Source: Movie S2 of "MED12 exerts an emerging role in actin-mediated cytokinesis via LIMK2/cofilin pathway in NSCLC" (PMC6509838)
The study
The authors use CRISPR-Cas9 to knock out MED12, a subunit of the Mediator complex that regulates transcription, in human non-small cell lung cancer cell lines. They compare the knockout cells with wild-type cells and with knockout cells given MED12 back, looking at growth and cell division.

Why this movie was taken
It follows individual cells of the PC9 knockout clone MED12 KO1 (lung adenocarcinoma) over time in culture; Movie S1 is the wild-type counterpart. It is a single grey-level transmitted-light panel, described in the methods as differential interference contrast, with no fluorescent marker. Cells were in a glass-bottom dish at 37 °C and 5% CO2, imaged with a 40x dry lens on a CV1000 system. The methods give one image every 5 min; the file has 305 frames, but no clock is visible in the first and last frames, so the total real time is unsure. No scale bar is visible in those frames. It is also unsure whether the file shows one continuous field throughout.

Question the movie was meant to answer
How do MED12-knockout cells behave over time, and if they enter division, how does each division proceed and end?

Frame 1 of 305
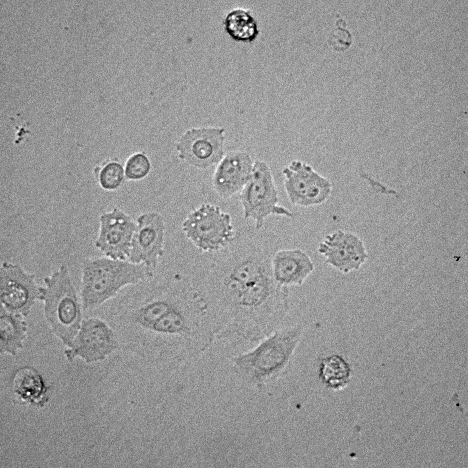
These are PC9 lung adenocarcinoma cells, driven by mutant EGFR, growing as an adherent culture without MED12. MED12 belongs to the kinase module of Mediator, the complex that carries signals from transcription factors to RNA polymerase II; there it stabilises and activates cyclin C-CDK8, while MED13 anchors the module to the core (PMC8540245). Its loss should therefore act on division indirectly, through altered gene expression. A dividing epithelial cell normally rounds up, aligns its chromosomes on a spindle, separates them, then closes an actomyosin ring and cuts the remaining bridge so that each daughter keeps one nucleus. The movie tests whether knockout cells enter this sequence and complete it.

Most cells are now in interphase, flattened on the glass with visible nuclei and dark nucleoli, and many have knobbly, ruffled or retracting edges. Two smooth, rounded cells lie side by side, probably daughters of a recent division, although that division was not filmed. One very thin, widely spread cell seems to hold two nuclei pressed together, each with its own nucleoli. It may have failed cytokinesis earlier, but fusion, a lobed nucleus or two tightly apposed cells could look similar. A few dark, granular, rounded bodies are probably dead or dying cells. No cell shows a clear metaphase plate or cleavage furrow yet.

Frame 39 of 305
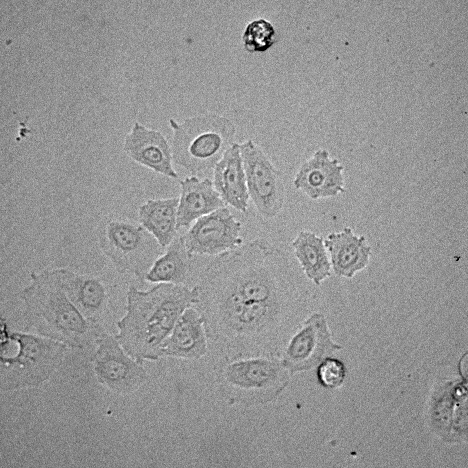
MED12-knockout cells enter mitosis and some finish it cleanly, but the suspected binucleate cell splits three ways. An elongated interphase cell beside a dying cell is a sphere by frame 3 and two round daughters by frame 7. By frame 14 they are spreading, each with one visible nucleus, so adhesions are re-forming. The two rounded cells noted earlier also flatten into separate cells, supporting a recent division. Another flat cell is a sphere at frame 9 and two bodies at frame 11; its daughters move apart on a thin intercellular bridge that is still present at frame 20 and gone at frame 21, so this pair probably completed the final cut.

The suspected binucleate cell withdraws its margins at frame 16 and is an unusually large sphere at frames 17–19, about 1.4 times as wide as an ordinary mitotic sphere, as a doubled genome would predict. From frames 20 to 24 it becomes three round bodies, two beside the glass and a bright one resting on them, suggesting a multipolar spindle, which is not visible. The bright product settles by frame 31 and no longer has its own outline; by frame 39 one large cell with irregular nuclear contents lies against a smaller nucleated one. Two of the products have probably rejoined. A very broad, thin cell with a clustered or lobed nucleus stays undivided, perhaps from an earlier failed mitosis.

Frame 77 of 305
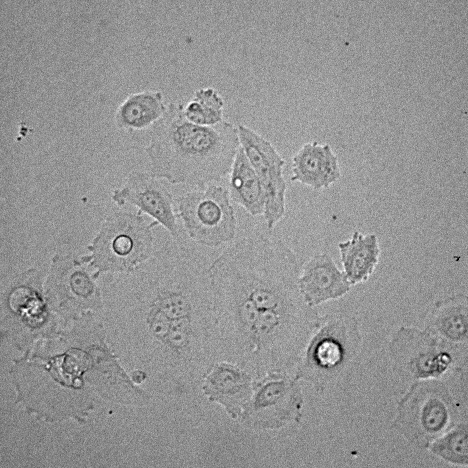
A large mitotic sphere divides abnormally, apparently into three, and cannot keep all its products apart. Its origin is unusual. A central ruffled cell rounds at frames 47–48 and is gone from its place at frame 49, when a raised sphere appears on the cell with the prominent oval nucleus. That cell pulls in its skirt, and by frame 52 only one large sphere remains, with nearly twice the volume of the neighbour's sphere. Either the loosely attached neighbour floated away while an already polyploid cell rounded, or the two joined; extra centrosomes would explain a multipolar spindle in both cases, though none is visible.

The sphere becomes three round bodies at frames 55–57. Two spread as adjoining cells until frame 64, but from frame 66 one broad cell replaces them, with a large nuclear region holding several nucleoli, so the furrow between them probably regressed before final cutting; rapid fusion would look similar. The third product stays small, ruffled and dark inside, and may be poorly viable.

The products of the earlier three-way division also lose their border by frames 42–44, leaving clustered nuclear lobes in one thin sheet. The central giant cell remains undivided, its nucleus clearly lobed or multiple. Vacuolated and granular cells nearby suggest stress or death.

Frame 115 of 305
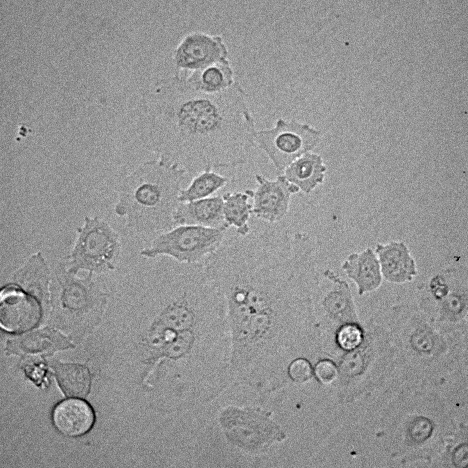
Many MED12-knockout cells are now completing ordinary two-way divisions, so loss of MED12 does not block mitosis or furrowing outright. The isolated ruffled cell and a member of the adjacent elongated pair round up by frame 83, and each is two cells by frame 90. A cell beside the dead clump at the left is a sphere at frame 85 and two bodies at frame 88, though the clump then hides its products. The other elongated cell pinches at frame 109 and gives two cells by frame 115, while two fresh round daughters lie near the dead bright body. At the right, a cell is round at frame 87 and two at frame 91, about 20 min if frames are 5 min apart. Its daughters respread with one nucleus each but stay pressed against each other to frame 115, so completed furrowing does not show that the last bridge was cut.

The multilobed giants near the centre stay flat and undivided. Because their neighbours divide, they are probably delayed or arrested by extra genomes, though slow cycling would look the same. The broad vacuolated cell at the lower left behaves differently: its large vacuoles shrink by frame 104, and at frames 114–115 it rounds into an unusually large sphere, perhaps a polyploid mitosis, though pre-death rounding is possible. The third product of the three-way division survives, with a compact nucleus, so my low-viability guess weakens.

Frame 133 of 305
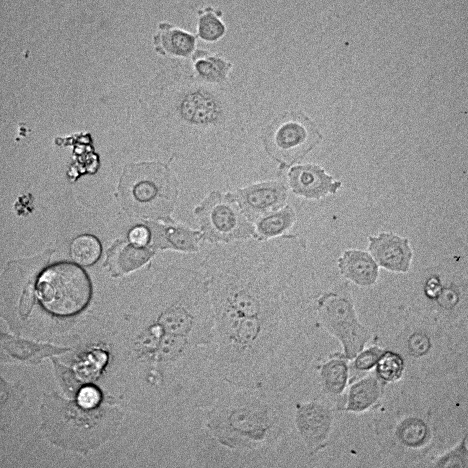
The unusually large sphere now proves to be a genuine mitosis of a probably polyploid cell, one that splits abnormally and quickly loses a furrow. Beside it a neighbour also rounds up, elongates at frame 118 and gives two small daughters, while the large cell becomes three bodies at frames 119–121, as a multipolar spindle would produce. At frame 122 two of those three are one larger round body, so their furrow has probably regressed before either respread. This product flattens into a very broad, thin cell by frame 127, and the third body stays round and bright on top of it, dying or slow to respread.

Ordinary division continues. The uppermost cell is a sphere at frame 122, two by frame 125, and gives two spreading cells with one nucleus each. A cell beside the dead bright body at the lower right rounds by frame 125 and is two by frame 129; both products spread. A spindle-shaped cell also cleaves, but one daughter spreads while the other stays round and bright, so sisters can recover at different rates.

The multilobed giants remain undivided. The drifting, blistered sphere is probably a swollen dying cell; beside it another cell has just rounded, probably entering mitosis.

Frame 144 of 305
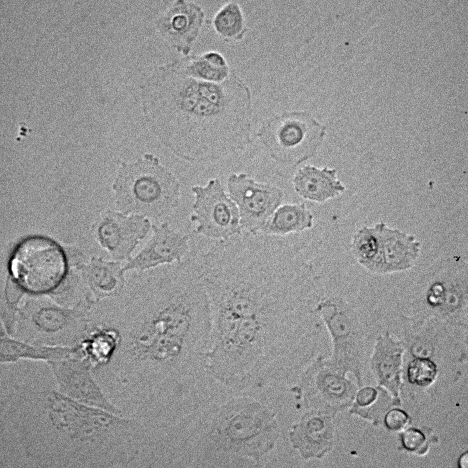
Two sister knockout cells that had divided long before now become one cell, while other cells keep completing two-way divisions. The touching pair at the right edge are the daughters of the cell that cleaved at frame 91, and they have stayed side by side since. Each has its own outline at frame 134; at frame 135 a broad waist joins them, and from frame 136 one ruffled outline surrounds both, with the two nuclei moving together by frames 137–138. This is 44 frames after furrowing, about 3.7 h if frames are 5 min apart. An intercellular bridge that was never cut probably reopened, leaving a binucleate cell; fusion of sisters is possible, and simple overlap would not explain the lost waist.

The cell that had just rounded beside the blistered sphere elongates by frame 135 and is two spheres by frame 137, and its products flatten from frame 139. A second cell, at the lower right, rounds by frame 140, pinches by frame 142 and is now two round daughters. Rounding, furrowing and early spreading therefore run at an ordinary pace.

I earlier read two bright round products as dying or recovering poorly, but both respread, by about frames 135 and 139, so they were only slower. The multilobed giants still do not divide.

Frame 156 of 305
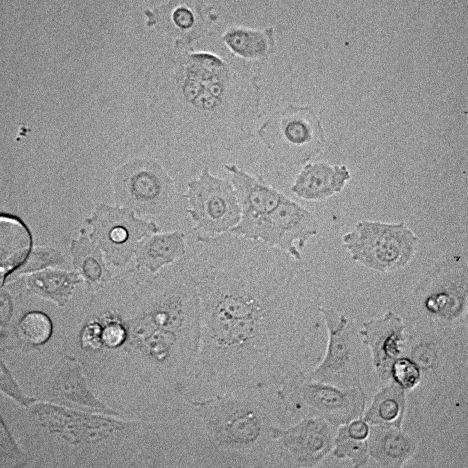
A second pair of sister knockout cells becomes one binucleate cell, while ordinary division continues. In the central cluster, two cells with distinct outlines lose their border at frames 151–152, leaving two nuclei inside one ruffled outline, and by frame 156 the nuclei lie against each other. These are the daughters of the elongated cell that cleaved at about frame 86, and they have stayed neighbours since. The opening comes about 66 frames after furrowing, 5.5 h if frames are 5 min apart, so late reopening of an uncut bridge is again the likeliest cause, with fusion of sisters as the alternative.

The round daughters at the lower right respread by frame 148 and stay separate. At the left edge, a flat cell with an oval nucleus pulls in its margins by frame 154 and is a smooth sphere from frame 155, probably entering mitosis. The earlier merged pair at the right remains one broad cell with clustered nuclear contents; the dark clump over it drifted away as debris.

The small third product of the early three-way division is drawn into a thin cap over the nuclear region of the upper giant, its former sister, and by frame 156 only an arc remains. It has probably rejoined the giant or been covered by it. One spread cell's nuclear region rounds and brightens without its margins retracting, so this is probably not mitotic entry. The other multilobed giants remain undivided.

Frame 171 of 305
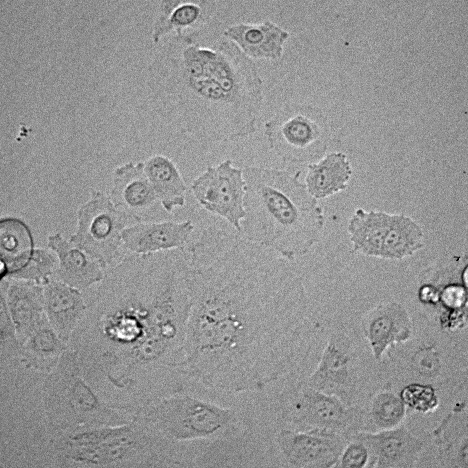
MED12-knockout cells complete two more ordinary divisions, so the spindle and contractile ring still work in many of them. The left-edge sphere is two round daughters by frame 159. The cell with a large round nucleus in a broad, thin skirt becomes a sphere by frame 159 and two joined cells by frame 163, about 20 min if frames are 5 min apart. In each pair one daughter spreads while its sister is still round and bright, but the sister soon follows. All four are now flat, each with one visible nucleus, so adhesions and nuclear envelopes have probably re-formed.

In the merged cell of the central cluster, the two nuclei lie end to end at frames 157–160 and then pack into one elongated profile from frame 161, still with several nucleoli. Because they were seen to approach, tight apposition is the better reading than a single nucleus, though the boundary between them is no longer resolved. The merged pair at the right still shows two adjacent nuclear areas, supporting binucleation. The brightened, rounded nuclear region nearby dims and becomes more oval by frame 171 without margin withdrawal or division, so it was not mitosis. The multilobed giants remain undivided.

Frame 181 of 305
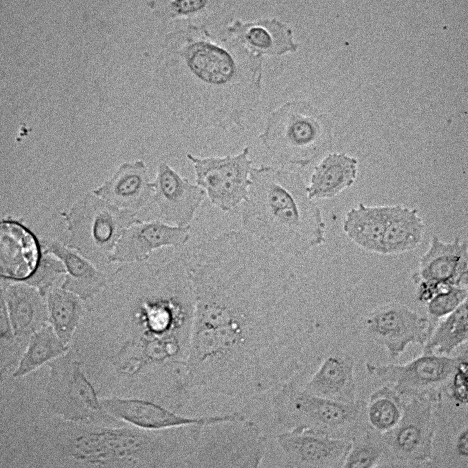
No cell is seen to round up and cleave over this interval, so the knockout cells here are mainly spreading, migrating and reshaping. At the right edge, an oval-nucleated cell spreads beneath the dead bodies from frame 173. A round, bright neighbour stays rounded until about frame 178, then flattens by frame 181. They could be sisters respreading at different speeds, but no division was seen there. Near the bottom, a broad cell withdraws its thin margins and becomes a spindle with a long trailing process by frame 181, as adhesion release with actomyosin contraction would produce; this alone does not indicate mitosis.

The merged pair keeps one ruffled outline around two nuclear areas with a sharper line between them. Binucleation remains likely, although that line could be a retained cell border.

In the upper giant, the lobed nuclear region becomes a smoother, more compact oval while the thin skirt stays spread. The lobes may be packing together, or the cell may be starting to round, but it has not entered recognisable mitosis.

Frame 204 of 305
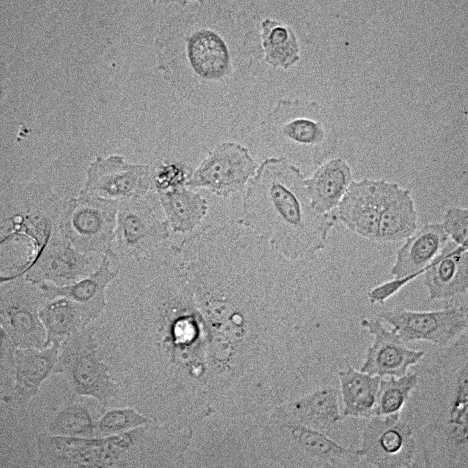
MED12-knockout cells return to active division, and three apparently make ordinary two-way splits. The spindle-shaped cell near the bottom is a sphere by frame 183 and two rounded daughters at frames 186–187, so its earlier margin withdrawal, which I had not counted as mitosis, was probably mitotic entry. One daughter flattens first while its sister is still round at frame 193. Now both are spread, each with one visible nucleus, so cytokinesis probably held.

At the right edge, the oval-nucleated cell beside the dead bodies is a sphere at frame 183 and two round bodies at frame 186, about 15 min if frames are 5 min apart. These flatten from frame 190, though crowding makes their later lineage less certain. Below them another cell contracts, rounds by frame 189 and is paired at frame 193 before its products spread among neighbours.

The merged pair still shares one outline around two nuclei pressed along a straight line. Two apposed nuclear envelopes would look like this, so binucleation remains likely, although a partial border is not excluded. The upper giant keeps its compact oval nuclear region and spread skirt, so compaction alone did not signal mitosis. The multilobed giants remain undivided.

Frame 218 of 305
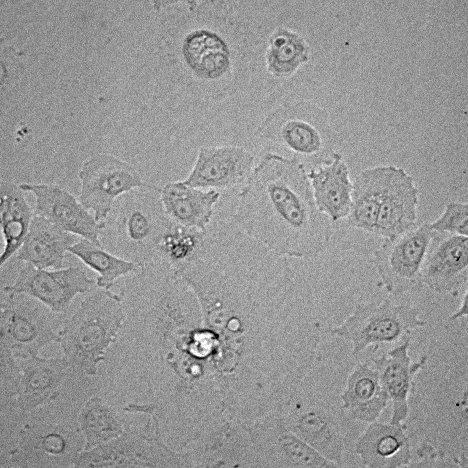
No cell is seen to round up and cleave over this interval, so the MED12-knockout cells are again mainly between divisions, crawling and reshaping. At the left, a cell with a raised, round nuclear region and a thin skirt keeps that form until about frame 213, then flattens and stretches into a polarised shape by frame 218. It never withdrew its margins, so this was probably a change in adhesion and cortical tension, not mitosis. At the right, a long, bulb-tipped process shortens between frames 213 and 218, as rear adhesion release with actomyosin contraction would produce.

The upper giant's compact oval region shows curved internal boundaries from about frame 211, supporting several nuclear lobes packed together; folds or vacuoles could look similar. The vacuolated cell at the left edge loses its largest vacuole from view by frame 216, so collapse or movement out of the field is possible. The merged pair still holds two nuclei along a straight line inside one outline, and spreads as a single sheet, which favours a binucleate cell.

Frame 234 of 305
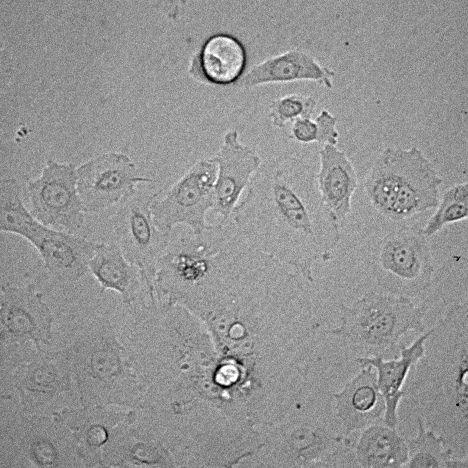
A MED12-knockout cell completes an ordinary furrow while the upper giant abruptly rounds up. The oval-nucleated cell below the giant withdraws its skirt from about frame 223, is a sphere by frame 226, elongates by frame 229 and is two bodies at frame 230, about 20 min from rounding if frames are 5 min apart. Both products are now respreading, each with one apparent nucleus, but they still lie close, so final cutting is not shown.

In the giant, the compact region becomes a smooth, ringed sphere inside a thin skirt by frame 232. At frame 233 the surrounding cytoplasm gathers on two sides of it, and by frame 234 a bright, thick sphere lies with a grey cell remnant at its edge. Cortical contraction and adhesion release would do this at mitotic entry, but swelling before death is equally plausible, since no spindle or chromosome plate is visible. Two bodies at this place also allow a cell lying on or inside another to be coming free.

The merged pair keeps two clearly outlined nuclei, each with its own nucleoli, touching along a line well inside the single cell margin. This strengthens binucleation, although a partial border is still possible.

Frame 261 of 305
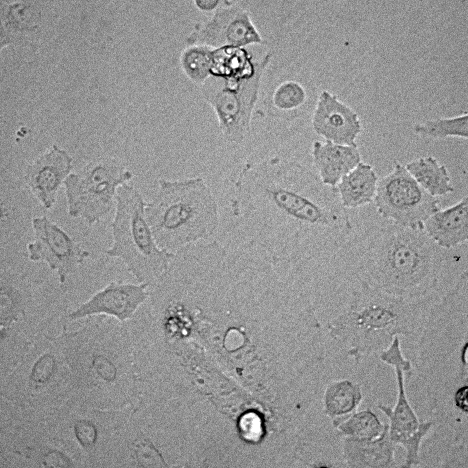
The merged sister pair at the right enters mitosis as a single cell, which confirms that it had become one binucleate cell. Its two nuclei sit side by side until frame 242, blur at frame 243 and give one smooth sphere by frames 244–245. This sphere has about twice the volume of the one that produced the sisters at frame 91, as two cells' contents would give. It lengthens at frame 250 and is three round bodies at frames 251–253, suggesting a multipolar spindle, which is not visible. The bright middle body then settles onto the largest product by frame 259, leaving a broad cell with a large nucleus beside a smaller ruffled one, so two products have probably rejoined.

The bright sphere formed by the upper giant bursts into blebs at frame 237 and is a dark clump by frame 239, as in apoptosis. A second rounded cell with lobed nuclear contents, beside it from frame 235, survives, so only part of the former giant, or a cell lying on it, died. Death in mitosis remains possible.

Two cells, one at the left and one near the merged pair, are spheres by about frame 240 and pairs by frame 243; both pairs respread. Of the previous division's products, one is a ragged spread cell while its sister keeps a raised, rounded nuclear region in a thin skirt, so it has not truly rounded up again.

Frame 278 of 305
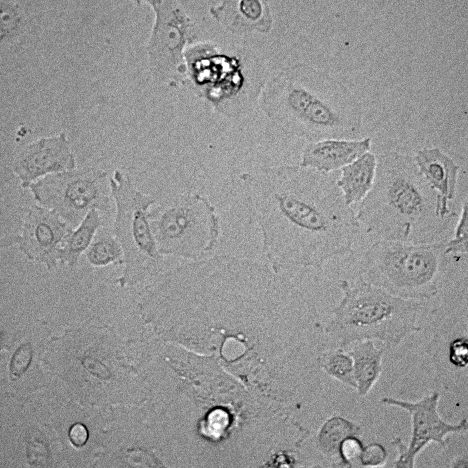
Two sister MED12-knockout cells become one binucleate cell, while others keep dividing. They are the daughters of the oval-nucleated cell that cleaved at frame 230. The upper one, with its raised nucleus and thin skirt, thickens its margin against its ragged sister at frame 269, and at frame 270 their outlines run together. From frame 272 one thin outline holds both nuclei, which move toward each other and are pressed together by frame 278. The opening comes about 40 frames after furrowing, 3.3 h if frames are 5 min apart, so an uncut bridge probably reopened late; fusion of sisters is also possible, and overlap is less likely because the nuclei come together.

The left spindle-shaped cell rounds by frame 267, is two spheres by frame 272, and its daughters spread one after the other. At the lower right, another sphere pinches by frame 267 and shows three lobes at frame 269, but only two bodies at frame 272. The third lobe was probably a cortical bleb drawn back in, though a failed third furrow is possible. A cell below it rounds by frame 275 and is now two round bodies.

The smaller ruffled product of the merged pair now shows a compact nucleus.

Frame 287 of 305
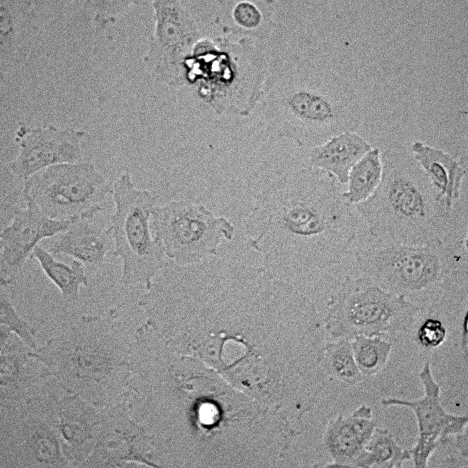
The last divisions among these MED12-knockout cells move into respreading, but at the lower right the cells may not all stay separate. Of three round bodies there, two flatten together from frame 281 to 283 and one ruffled cell with a large nuclear region replaces them by about frame 285; the third spreads beside it by frame 287 with its own nucleus. Re-fusion after an incomplete cut, or one cell overlapping another, would both fit. The pair just above keeps a clear border and one nucleus each, supporting my reading that its third lobe was a transient bleb.

The newly binucleate upper cell still holds its two pressed nuclei in one thin sheet, so overlap becomes less likely. In the central giant, the cell formed when two sisters merged at frames 151–152, the long nuclear profile becomes compact with curved internal boundaries. Its packed nuclei are probably shifting, but it does not round up.

At the left, a spindle-shaped cell pulls away from its neighbours and crawls off behind a ruffled front. A small smooth sphere at the lower left disappears by frame 287, having either flattened or detached.

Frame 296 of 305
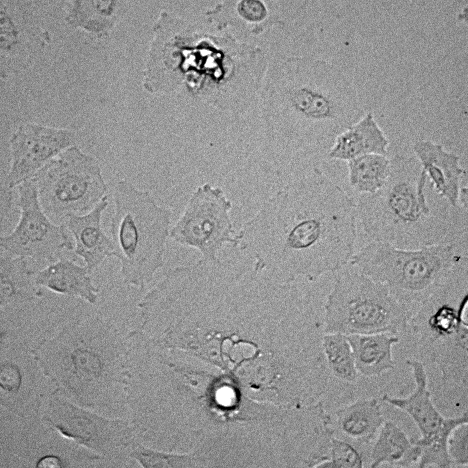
No cell is clearly seen to cleave over this interval, and the lower-right MED12-knockout cells settle out of division separately after all. The ruffled cell there shows two outlines from frame 290, and by frame 296 each has its own nucleus, with a third nucleated cell alongside. My re-fusion reading was therefore probably wrong; the two cells had overlapped while spreading. The pair above also keeps a border and one nucleus each.

The upper cell's two nuclei remain pressed together, supporting stable binucleation. The central giant's nuclear region is now a compact oval, but its thin skirt stays widely spread, so it is not rounding for mitosis.

In the vacuolated giant, one large vacuole is replaced by several compartments by frames 290–291, then a large one dominates again by frame 295. The vacuoles are probably dividing and fusing, although shifting neighbours could look similar; either way, the cell is still alive.

A large, smooth sphere at the lower-right edge may be entering mitosis, but its origin is unclear.

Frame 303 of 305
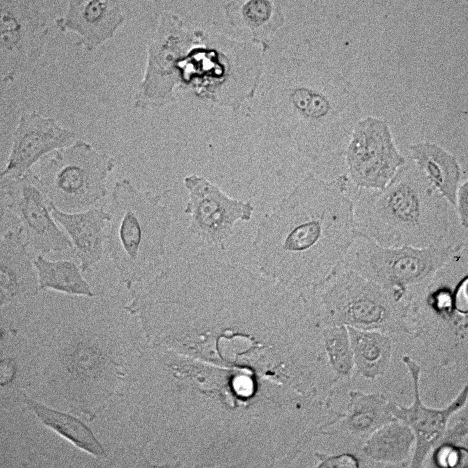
A fourth pair of sister MED12-knockout cells, the ragged cell and the rounder one below it at the upper right, appears to become one. They are the two products of the sphere that cleaved at about frame 242, and they have stayed in contact since. Each still has its own outline at frame 299; at frame 300 they share a broad front, and by frame 301 a single ruffled margin surrounds both, persisting at frame 303. This is about 59 frames after furrowing, 4.9 h if frames are 5 min apart. A late-opening bridge would explain it; fusion also would, and overlap remains possible, as the lower-right cells showed. The upper binucleate cell now shows two distinct, touching nuclei with nucleoli, strengthening that reading.

In the vacuolated giant, several compartments lose their partitions between frames 298 and 301, leaving one notched vacuole, which supports vacuole fusion. The central giant stays spread and undivided.

No completed cleavage is clear. One lower-right cell has a rounder, smoother outline by frame 302, perhaps starting mitotic rounding. The edge sphere's fate is unresolved: bright, split bodies there at frame 303 could be daughters, dying cells or drifting debris.

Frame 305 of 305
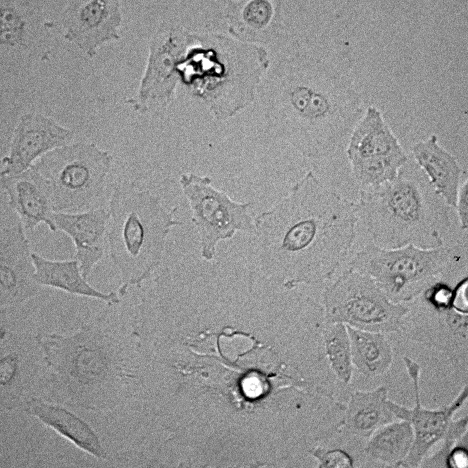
No division starts or finishes in these last frames, and the MED12-knockout cells mainly crawl and remodel their edges. The ruffled central cell pushes out a new process beside its two nuclear areas, and at the left a cell retracts from its neighbours, opening a gap, as local actin growth and adhesion release would produce.

The ragged upper-right sisters keep one outer margin, but a curved line separates their two nuclear areas. This could be a retained border, yet the earlier merged sisters also kept a line between apposed nuclei and later divided as one cell, so a merger remains the likelier reading with too few frames to settle it. The upper binucleate cell still holds two distinct touching nuclei, and the central giant stays spread and undivided. The smooth lower-right cell remains oval, so mitotic entry is unproven.

Across the movie, many knockout cells round, furrow and respread at ordinary speed. Four pairs of sisters become, or appear to become, one cell long after furrowing, and large cells divide three ways and rejoin, suggesting that failures arise mainly in the final separation, with multipolar spindles as a likely consequence. Without matched counts from wild-type cells, this movie cannot show that MED12 loss causes them.

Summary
PC9 cells without MED12 cycle between flat, crawling interphase and rounded mitosis. To divide, a cell releases its adhesions, rounds up, furrows and respreads. Many knockout cells furrow in two: two pairs form at frames 3–11, several at frames 83–129, and more at frames 155–163, 183–193 and 226–275. Rounding to two bodies usually takes 3–5 frames. At 5 min per frame that is 15–25 min, and the movie covers about 25 h. One lineage goes from cleavage at frame 91 to its next cleavage at frame 251, only about 13 h at that rate, so the true interval may be longer. Divisions come in bursts, with none seen at frames 171–181 or 204–218.

The commonest visible fault comes late. Sisters respread as two cells, stay in contact, then become one binucleate cell: furrow at frame 91 and merger at 135, 86 and 152, 230 and 270, and probably 242 and 301. That is 40–66 frames later, roughly 3–5.5 h at 5 min per frame. Very large spheres divide three ways, at frames 20–24, 55–57, 119–121 and 251–253, and two of the products usually rejoin. Giant cells with lobed or multiple nuclei accumulate. Most stay spread; one re-enters mitosis at frame 115, and part of another rounds and dies at frames 234–239. An apparent merger at frames 281–285 was probably overlap.

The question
MED12-knockout cells crawl, enter mitosis and round and furrow promptly, so MED12 is not strictly required for these steps. Some finish: after one division the bridge breaks between frames 20 and 21. Others end abnormally in two ways. Sisters merge long after furrowing, which points to failed abscission rather than a failed contractile ring, and large, probably polyploid cells split three ways. Fusion of sisters cannot be excluded because bridges and membranes are poorly resolved. In Movie S1, wild-type sisters also furrow promptly, and one pair's stretched bridge at frame 18 is gone by frame 20. That movie has only 28 frames and cannot test for mergers 40–66 frames after furrowing. Whether MED12 loss causes the failures requires counts over equal times in wild-type and rescued cells.

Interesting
1. All four apparent mergers of flattened cells join sisters (frames 135, 152, 270 and 301). An intercellular bridge may stay uncut for hours and reopen; in other cells an impaired abscission checkpoint or an unstable bridge lets the furrow regress and makes tetraploid cells (PMC8699595). Confidence is high for sisterhood, good for three mergers and low for molecular cause. Tubulin, membrane, midbody and chromatin-bridge markers would separate regression from fusion.

2. One failure feeds the next. The sisters merged at frame 135 round at frame 244 as one sphere with about twice their mother's volume, form three bodies at frames 251–253, and leave unequal products. The cell that looked binucleate at frame 1 also splits three ways at frame 20. Work on other cells reports multipolar anaphase in tetraploid cells lacking functional p53 (PMC8699595). Confidence is good for the sequence and low for the spindle. Labelled histone and centrin would test it.

3. At frames 47–52 a rounded neighbour vanishes just as a raised sphere appears on an oval-nucleated cell, and one large sphere results, which divides three ways. It may have floated off, or the two may have joined in or near mitosis. Confidence is low. Two-colour membrane and nuclear labels in mixed cultures would tell.

